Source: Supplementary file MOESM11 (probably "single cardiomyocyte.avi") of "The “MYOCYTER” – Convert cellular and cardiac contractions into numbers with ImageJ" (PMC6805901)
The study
The authors wrote an ImageJ macro that measures cell and heart contractions from ordinary video. It uses the difference between successive frames ("speed") and the difference from a reference frame ("amplitude"). They test it on synthetic videos, isolated mouse cardiomyocytes and whole hearts.

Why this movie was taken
It is an example input video. The listed caption, "Moving bar", does not fit the frames, which show one cell; it is most likely the single isolated cardiomyocyte used to compare analysis of the whole frame with analysis restricted to the cell. The cell is probably from a C57BL/6J mouse; its age (neonatal, unpaced, or adult, paced at 1 Hz) is not stated for this file. No treatment is mentioned. Single panel, greyscale transmitted light, no fluorescent marker. Cells were generally filmed at 20-fold magnification with a smartphone on the eyepiece, at 120 or 240 frames per second; the rate and scale here are not given. About half of the 601 frames are duplicates.

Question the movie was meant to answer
How does the cell move over time, if at all, and which parts of the image change?

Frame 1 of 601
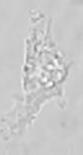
This is a single isolated heart muscle cell, attached to its dish by a thick central body and thin, tapering extensions at both ends. Its irregular, spread outline, unlike the brick-like rod of a freshly isolated adult cell, suggests a neonatal myocyte in culture, which would beat unpaced, though the file does not state the age. The granules crowded in the thick body refract light strongly and are probably lipid droplets, vesicles or mitochondria clustered near the nucleus; neither a nucleus nor sarcomere striations can be resolved here.

In cardiomyocytes generally, an action potential opens L-type calcium channels, the entering calcium triggers release from the sarcoplasmic reticulum through ryanodine receptors, and calcium bound to troponin lets myosin pull on actin. Relaxation follows as SERCA and the sodium-calcium exchanger clear the calcium. Because adhesions anchor the edges, a beat should drag the granules inward more than it shortens the whole cell. The granules therefore serve as natural markers of contraction, and the movie asks where and when they move.

The cell looks intact and still adherent, with extended processes and no obvious blebbing. One frame cannot show whether it is resting or mid-beat, so I take this as a provisional reference position.

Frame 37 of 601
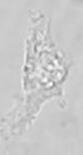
The cell stays mechanically quiet through most of this interval: the granules in the thick body keep their spacing, and the anchored edges and both tapering extensions hold their positions to frame 35. This fits a myocyte resting between beats, with cytosolic calcium probably low and few myosin heads pulling on actin, though calcium is not measured here. It supports frame 1 as a resting reference, because a cell caught in mid-beat should have relaxed and its granules drifted outward. A sustained contracture would look equally still, so stillness alone does not prove diastole.

In the latest frame the granules make a slight shift toward the lower process while the tip of that process stays put. The shift is small but stands clearly above the scatter of the preceding rest, and it runs the same way across the body, so it is probably the onset of a contraction, with calcium just beginning to recruit myosin. How far it develops cannot be judged from one frame.

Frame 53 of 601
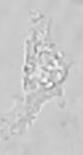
The myocyte completes its first beat, so its earlier stillness was rest rather than contracture or failure to contract. By frame 39 to 40 the narrow upper extension has been pulled strongly toward the thick body, whose granules shift toward the lower process and partly change focus as the body rounds, while a faint bulge appears on its free side. Shortening at nearly constant volume would push cytoplasm sideways and thicken the cell.

The lower process is drawn only slightly toward the body, by about a tenth of the upper tip's travel, so it is probably the firmer anchor. The upper tip moves more than the granules, and the lowest granules least, so the pull converges on the junction between body and lower process. This differs from my expectation of two anchored ends.

Shortening starts at about frame 37 and peaks near 43. It is still strong at 45, half reversed by 47, and about a tenth remains at 53. Relaxation therefore takes roughly two to three times as long as shortening. This asymmetry fits fast calcium release and myosin activation, then slower calcium removal and elastic recoil, probably helped by titin and the stretched adhesions. The granules' near return to their starting arrangement indicates reversible contraction rather than migration. A single beat cannot show whether the trigger was spontaneous or paced.

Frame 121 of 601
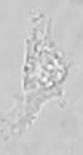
The myocyte finishes relaxing and stays in diastole, with no second beat visible. A last trace of shortening, less than a tenth of the beat, eases out of the upper extension and body over the first 20 to 40 frames; after that the extension is fully extended and the granules keep the same arrangement to frame 121. The small differences in granule brightness and sharpness are no larger than compression flicker. The cell ends at its starting length, with no lasting shortening and no creeping of the adhesions.

Rest lasts far longer than contraction: about 60 frames or more here, against roughly 20 for the beat including most of its slow tail.

During such a pause, cardiomyocytes generally keep cytosolic calcium low while SERCA reloads the sarcoplasmic reticulum and the sodium-calcium exchanger exports the calcium that entered. The tail probably reflects the end of that clearance together with slow viscoelastic recoil. This cell is probably waiting for its next trigger, either a pacing pulse or a spontaneous depolarization. The interval to the next beat will help judge its rhythm, though regularity alone would not prove pacing.

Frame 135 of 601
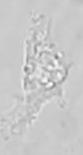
The myocyte fires a second beat and almost fully relaxes, so its contraction is repeatable. By frame 123 the upper extension and nearby granules are already moving toward the body. Shortening is strong at 126 and 128, largely reversed by 133, and the resting arrangement is nearly restored at 135. The lower process again hardly moves, which strengthens the idea that it is the firmer anchor.

At peak shortening the granules crowd around a clearer, rounded centre with a dark spot. Thickening probably changes the focal plane there, perhaps bringing the nucleus into view, but this cannot be confirmed.

The partly shortened state at 123 shows again that contraction develops over several frames. The two beats begin roughly 85 frames apart. They reach the same peak displacement and follow a similar course, which suggests that calcium release and removal recovered during the pause; one interval cannot distinguish pacing from spontaneous firing.

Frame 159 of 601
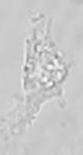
The myocyte finishes its second relaxation and settles into diastole. At frame 135 the upper extension and nearby granules were still slightly drawn toward the body. They make most of their remaining outward shift by frame 139 and stay nearly fixed from about 143 to 159, while the lower process hardly moves.

Relaxation therefore has a quick phase, which reversed most of the shortening by 133, and a smaller, slower tail. The tail probably reflects the last calcium being removed and the remaining cross-bridges detaching, with viscous drag from the cytoskeleton slowing elastic recoil; contrast alone cannot separate these. Including it, this beat lasts about 20 frames, like the first.

The granules regain their resting arrangement, and no aftercontraction is visible that might hint at spontaneous calcium release. The next beat will provide a second interval for judging rhythm.

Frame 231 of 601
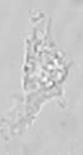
The myocyte stays in diastole at every sampled moment, and the rest now outlasts the first cycle. Its upper extension remains fully extended and the granules in the thick body keep their resting arrangement, differing only by compression flicker.

The first two beats began about 85 frames apart, so a regular rhythm would have put a third near frame 207. At 207, 219 and 231 the cell shows no shortening, nor the slow tail of relaxation that was still visible about 13 frames into the second beat. A beat hidden between samples is therefore unlikely, though not excluded.

If none was missed, the interval has lengthened to at least 108 frames. That favours irregular spontaneous firing, as is common in isolated neonatal myocytes, over steady pacing with reliable capture. A failed pacing response or uneven video timing could also explain it. The maintained length argues against contracture; the pause probably reflects a delayed trigger, though membrane voltage and calcium are not measured.

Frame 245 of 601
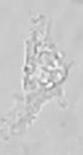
The myocyte fires its third beat and is in late relaxation by frame 245, so the long pause was a delayed trigger rather than lost contractility. The upper extension and nearby granules are already drawn toward the body at 233 and strongly shortened at 236. They move back out through 240 and 243, but remain slightly short at 245, while the lower process again hardly moves.

Counting from the first visible movement, the cycles last about 85 and 110 frames. This strengthens the case for irregular spontaneous firing, though uneven video timing or failed pacing capture remains possible. Within the beat, the course resembles the second one, so the trigger varies more than the calcium release and removal that probably shape each contraction.

The clearer, rounded region reappears as the body shortens, and its curved upper rim lingers during relaxation. A repeatable focus change fits the body thickening and perhaps bringing the nucleus into view, but its identity remains unproven.

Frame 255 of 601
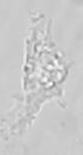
The myocyte finishes its third relaxation and returns to diastole. The upper extension and the granules on that side of the body make a last small outward shift, mostly by frame 248. From there to 255 the granules nearly hold their positions, while the lower process stays still. The slow tail seen after the second beat is therefore repeatable. From first visible shortening at 233, this beat takes about 15 to 20 frames, close to the second despite the longer rest before it.

That similarity suggests calcium removal and elastic recoil proceed at much the same pace each time, with irregularity lying mainly in the trigger, though neither calcium nor voltage is measured. The smooth curved rim of the clearer region breaks up and fades as the body lengthens, which fits the body thinning back toward its resting focus. A faint trace remains at 255, so the last small recoil may not be complete. No aftercontraction is visible.

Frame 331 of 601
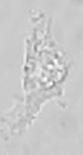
The myocyte completes its third relaxation and rests again, with its upper extension fully extended and the granules in the thick body holding their spacing through most of frames 255 to 331. The faint curved rim left after the third beat softens into the granular texture while the extension and body make a last, very small outward drift, only a few per cent of the beat, that ends at about frame 270 to 280. Recoil at this pace is slower than the main relaxation and probably reflects the viscoelastic cytoskeleton settling, though calcium is not measured and compression could stretch so small a tail.

About 98 frames have now passed since shortening began at 233, already longer than the first cycle of about 85 but still shorter than the second of about 110. A hidden beat is unlikely, because samples fall about 13 frames apart and beats last 15 to 20. The cell's usual interval may therefore be nearer the longer one, with the first beat-to-beat interval unusually short; this tempers my case for strong irregularity. A beat near frame 343 would support that. Until then, the trigger remains unresolved between spontaneous depolarization and pacing.

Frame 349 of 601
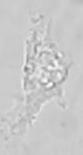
The myocyte fires a fourth beat and is in late relaxation by frame 349. It is still at rest at 334, then at 337 the upper extension and nearby granules are already drawn toward the body. Shortening is strong at 340 and almost unchanged at 343, most of it reverses between 343 and 349, and a small residual shortening remains. The brief hold near the peak probably reflects myosin still pulling while calcium stays raised, though duplicated frames may exaggerate it.

The beat began about 104 frames after the third, slightly earlier than the 343 I suggested. The intervals are now roughly 85, 110 and 104 frames: unequal, but less erratic than the long second pause implied. That fits a spontaneous trigger with moderate variability, without excluding pacing recorded with uneven video timing.

The lower process again moves little, and the rounded clearer centre, dark spot and curved rim return with shortening. As the cell relaxes, the central dark spot travels outward with the granules and by 349 lies beside a bright granule, so it is probably a granule or its shadow rather than a nuclear structure. The curved rim could still mark a nucleus carried into focus as the body thickens, but nothing here identifies it.

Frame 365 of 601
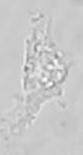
The myocyte completes its fourth relaxation and returns to diastole. Granules beside the upper extension make their last small outward shift, mostly by frame 357, while those near the lower process hardly move. This gradient again fits a freer upper end recoiling against a firmer lower anchor. From first visible shortening at 337, the beat lasts about 20 frames, similar to the previous two, so the relaxation machinery probably recovers fully between beats. The late tail is what slowing calcium removal and viscous drag on elastic recoil would produce, though neither is measured.

The curved rim lags behind the granules: it is still clear at 352, breaks into fragments around 357 to 360 and is faint at 365. It probably reports a slight remaining thinning of the body that carries it out of focus. A dark spot among the lower granules persists at 365; it is a different structure from the one at the centre of the shortened body, which now lies beside a bright granule, so it says nothing about a nucleus. No aftercontraction is visible.

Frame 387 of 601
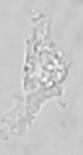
The myocyte stays in diastole, and its fourth relaxation is now complete: from frame 365 to 387 the upper extension stays fully extended and the granules in the thick body hold their spacing, with only compression flicker in their contrast. Samples three or four frames apart would have caught a beat lasting 15 to 20 frames, so none was missed here. No small aftercontraction is visible either, so there is no mechanical hint of calcium leaking from the sarcoplasmic reticulum strongly enough to engage myosin, though calcium itself is not measured.

The dark spot among the lower granules and the separate dark mark beside a bright granule, which lay at the centre of the shortened body, both persist throughout this rest. Both are probably ordinary granules, vesicles or their shadows, so neither is good evidence for a nucleus entering focus during shortening.

About 50 frames have passed since the fourth beat began. If the earlier intervals of 85 to 110 frames hold, the fifth should start between about frames 422 and 447.

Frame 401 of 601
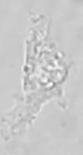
The myocyte fires its fifth beat much earlier than I predicted and is in late relaxation by frame 401. The upper extension and nearby granules are already drawn inward at 389 and strongly shortened at 392, then move back out through 396 and 399. A slight residual shortening remains at 401, and the lower process again moves little.

The beat began about 52 frames after the fourth, against earlier intervals of roughly 85, 110 and 104, so the moderate variability I inferred was too mild. This strengthens the case for irregular spontaneous firing. Pacing with missed captures could explain 52 beside 104 or 110, but fits 85 poorly unless video timing is uneven.

The granules travel as far as in the earlier beats. Full shortening after so brief a rest suggests the membrane had recovered excitability and the sarcoplasmic reticulum had largely reloaded, though voltage and calcium are not measured. The curved rim returns during relaxation and is fading at 401, as in earlier beats.

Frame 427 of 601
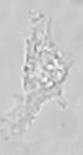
The myocyte finishes its fifth relaxation and settles into diastole. The upper extension and the granules on that side of the body make their last small outward shift mostly by frame 405, with little left by 410. They then hold their positions to 427, while the lower process stays still.

From first visible shortening at 389, this beat takes about 16 to 20 frames, like the earlier ones, although the rest before it was only about half as long. The short interval therefore did not visibly slow relaxation, which suggests that SERCA and the sodium-calcium exchanger still cleared calcium at their usual pace, though calcium is not measured. The smooth band across the body breaks up into separate bright granules by 405 to 410, consistent with the body thinning back toward its resting focus.

An early beat can come from spontaneous calcium release depolarizing the membrane, but no aftercontraction follows here to support that. The cause of the early trigger remains open.

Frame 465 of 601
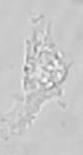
The myocyte stays in diastole through frame 463, with its upper extension fully extended and the granules in the thick body holding their spacing. Samples six or seven frames apart would have caught a 16 to 20 frame beat, so the short fourth interval did not begin a run of rapid firing. No aftercontraction is visible either, which again gives no mechanical support for calcium release strong enough to engage myosin between beats.

At 465 the tip of the upper extension and the granules nearest it are drawn slightly toward the body. The shift is roughly an eighth of the earlier beats' travel, well above the scatter of the preceding rest, and it runs in the direction of contraction, so it is very probably the onset of a sixth beat, with calcium beginning to recruit myosin. It resembles the slight shift at 37 that opened the first beat. The interval since the fifth beat is about 76 frames, between the shortest and the first.

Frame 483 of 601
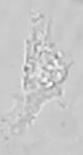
The myocyte fires a sixth beat and returns nearly to rest by about frame 483. The slight inward shift at 465 was its onset: by 468 the upper extension and nearby granules are pulled strongly toward the lower process, which itself moves little. Shortening is nearly unchanged at 471, begins to ease at 473 to 474 and largely reverses by 477, with only a small tail before the granules settle around 480 to 483. The brief plateau, also seen in the fourth beat, fits myosin continuing to pull before calcium falls, though duplicate frames could lengthen it.

The beat began about 77 frames after the fifth, giving intervals of roughly 85, 110, 104, 52 and 77. This spread further favours irregular spontaneous firing over steady pacing, if video timing is even. The beat still takes about 18 frames, so contraction and relaxation remain much steadier than the trigger.

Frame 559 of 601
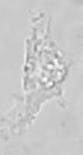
The myocyte stays in diastole after its sixth beat, with the upper extension fully extended and the thick body's granules holding their spacing through most of frames 483 to 559. The faint curved rim left at 483 fades into granular texture by about 508 to 521, while the extension and body drift outward by a last few per cent of the beat, as they did after the third. A hidden beat is unlikely, because samples fall about 13 frames apart and beats last 16 to 20. Granules at the tip of the upper extension look redrawn at 559, but those in the body have not shifted inward, so I do not count this as an onset.

About 94 frames have passed since the sixth beat began. After the early fifth beat, the intervals run about 52, 77 and now at least 94, so the trigger may be slowing back toward its earlier pace; three values cannot establish a trend. Rest at an unchanged length again argues against fatigue into contracture.

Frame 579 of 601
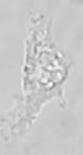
The myocyte fires a seventh beat and is in late relaxation by frame 579. It is still at rest at 566, so the redrawn tip at 559 was not an onset. By 569 the upper extension is strongly shortened and the body's granules have shifted toward the lower process, which moves little. Shortening is greatest at about 571 to 573, eases at 575, is less than half by 577 and leaves about a fifth at 579, again fitting rapid myosin recruitment and slower calcium removal and recoil.

The beat began about 101 frames after the sixth, so the intervals run roughly 85, 110, 104, 52, 77 and 101. The cell returned to its longer interval after the early beat, which favours variable spontaneous firing over a progressive change in rate.

The central dark spot at peak shortening becomes a dark mark beside a bright granule as the cell relaxes, as in the fourth beat. It is therefore probably a displaced granule or its shadow, which further weakens the nuclear interpretation.

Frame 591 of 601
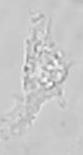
The myocyte finishes its seventh relaxation and settles into diastole. The granules nearest the upper extension make a last small outward shift, mostly by frame 581 to 583, and then hold their positions to 591, while the lower process stays still. The curved rim beneath those granules, still continuous at 579, breaks into fragments by 581 to 585 and merges with the granular texture, as expected if the body thins back toward its resting focus.

From a first visible shortening at about 567 to 569, this beat takes roughly 15 to 18 frames, within the range of the earlier ones. Rests of about 52 to 110 frames between beat onsets therefore led to much the same mechanical course, which supports irregularity in the trigger with consistent calcium removal and elastic recoil, though voltage and calcium are not measured. The granules regain their arrangement without an aftercontraction, so seven beats have left no visible residual shortening or slipping of the adhesions.

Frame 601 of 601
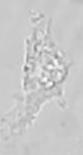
The myocyte ends the movie in diastole, with its upper extension fully extended and the granules in the thick body all but holding their positions from frame 591 to 601. Relaxation of the seventh beat is essentially complete; only the last few per cent of shortening may still be easing, as in the slow tails after earlier beats. Only about 34 frames have passed since that beat began, less than the shortest interval of 52, so this rest says nothing new about the rhythm, and no aftercontraction appears.

Over the whole movie, the cell contracts seven times without visible net movement. Each beat draws the upper extension and granules toward the firmer lower process, which is itself drawn only slightly toward the body, then releases them more slowly. All seven beats reach nearly the same displacement. The uneven intervals still favour a spontaneous trigger, probably with calcium handling and elastic recoil that recover between beats. Membrane voltage and calcium were not measured, and without a known frame rate the intervals cannot be converted into a heart rate or used to exclude pacing.

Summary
A single heart muscle cell, probably a neonatal myocyte, twitches seven times and relaxes almost fully between beats. In cardiomyocytes generally, membrane depolarization triggers calcium release, myosin pulls on actin, and calcium removal then permits relaxation; neither voltage nor calcium was measured here. Visible shortening begins near frames 37, 123, 233, 337, 389, 465 and 567, giving intervals of roughly 85, 110, 104, 52, 77 and 101 frames. Each beat pulls the upper extension, by about 5–6% of the visible cell length, and the granules of the thick body toward the lower process. That process is drawn toward the body by only about a tenth as much and is probably the firmer anchor. Shortening peaks about 6 frames after it starts. Relaxation takes two to three times as long, with a quick phase and a small tail, so most beats last about 15–20 frames; a last few per cent eases away over some 20–40 frames more. This probably reflects calcium removal and viscoelastic recoil. The cell ends at frame 601 in nearly its frame 1 arrangement, so contraction was reversible, without lasting shortening or detachment.

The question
The movie answers clearly that the cell moves, and where: it contracts in brief, repeated twitches separated by long rests, without net migration. The upper extension moves most, the granules of the thick body nearly as much while the body bulges and changes focus, the lowest granules less, and the lower process least; the surroundings show only compression flicker. Strong shortening appears at frames 41–45, 125–129, 235–239, 339–343, 391–395, 469–473 and 569–573; rest appears at 1, 121, 159, 331 and 601. The movie answers only partly how fast and by how much, because frame rate and scale are unknown and duplicate frames blur the timing. It cannot settle whether the trigger was spontaneous or paced.

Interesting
1. The twitch hardly varies although the intervals differ twofold: peak displacement agrees within about 3% and the width at half height is about 8–9 frames in all seven beats, including the early fifth at 389. Calcium handling and recoil therefore probably recover within about 52 frames (moderate to high confidence in the mechanics, moderate in the cause). Calcium imaging with paired pacing at varied intervals would test this.

2. The irregular intervals, varying by about a quarter of their mean, suggest variable spontaneous firing (moderate confidence). The constant beat width makes frames uneven within the beats unlikely as the reason, though time cut from the rests would not show. Three or four intervals lie near multiples of about 26 frames, but 85 and 110 do not, and random intervals would often fit as well, so missed responses to a regular stimulus are possible but not supported. Voltage recording with a logged stimulus would distinguish these; pacemaker-current or ryanodine-receptor blockers could then probe a spontaneous source.

3. The upper end moves roughly ten times as far as the lower, and the motion converges on the junction between body and lower process. This could mean weaker adhesion above, softer cytoplasm or uneven myofibril placement (high confidence in the asymmetry, low in its cause). Traction force microscopy, with vinculin and α-actinin staining of the same cell, would separate these.

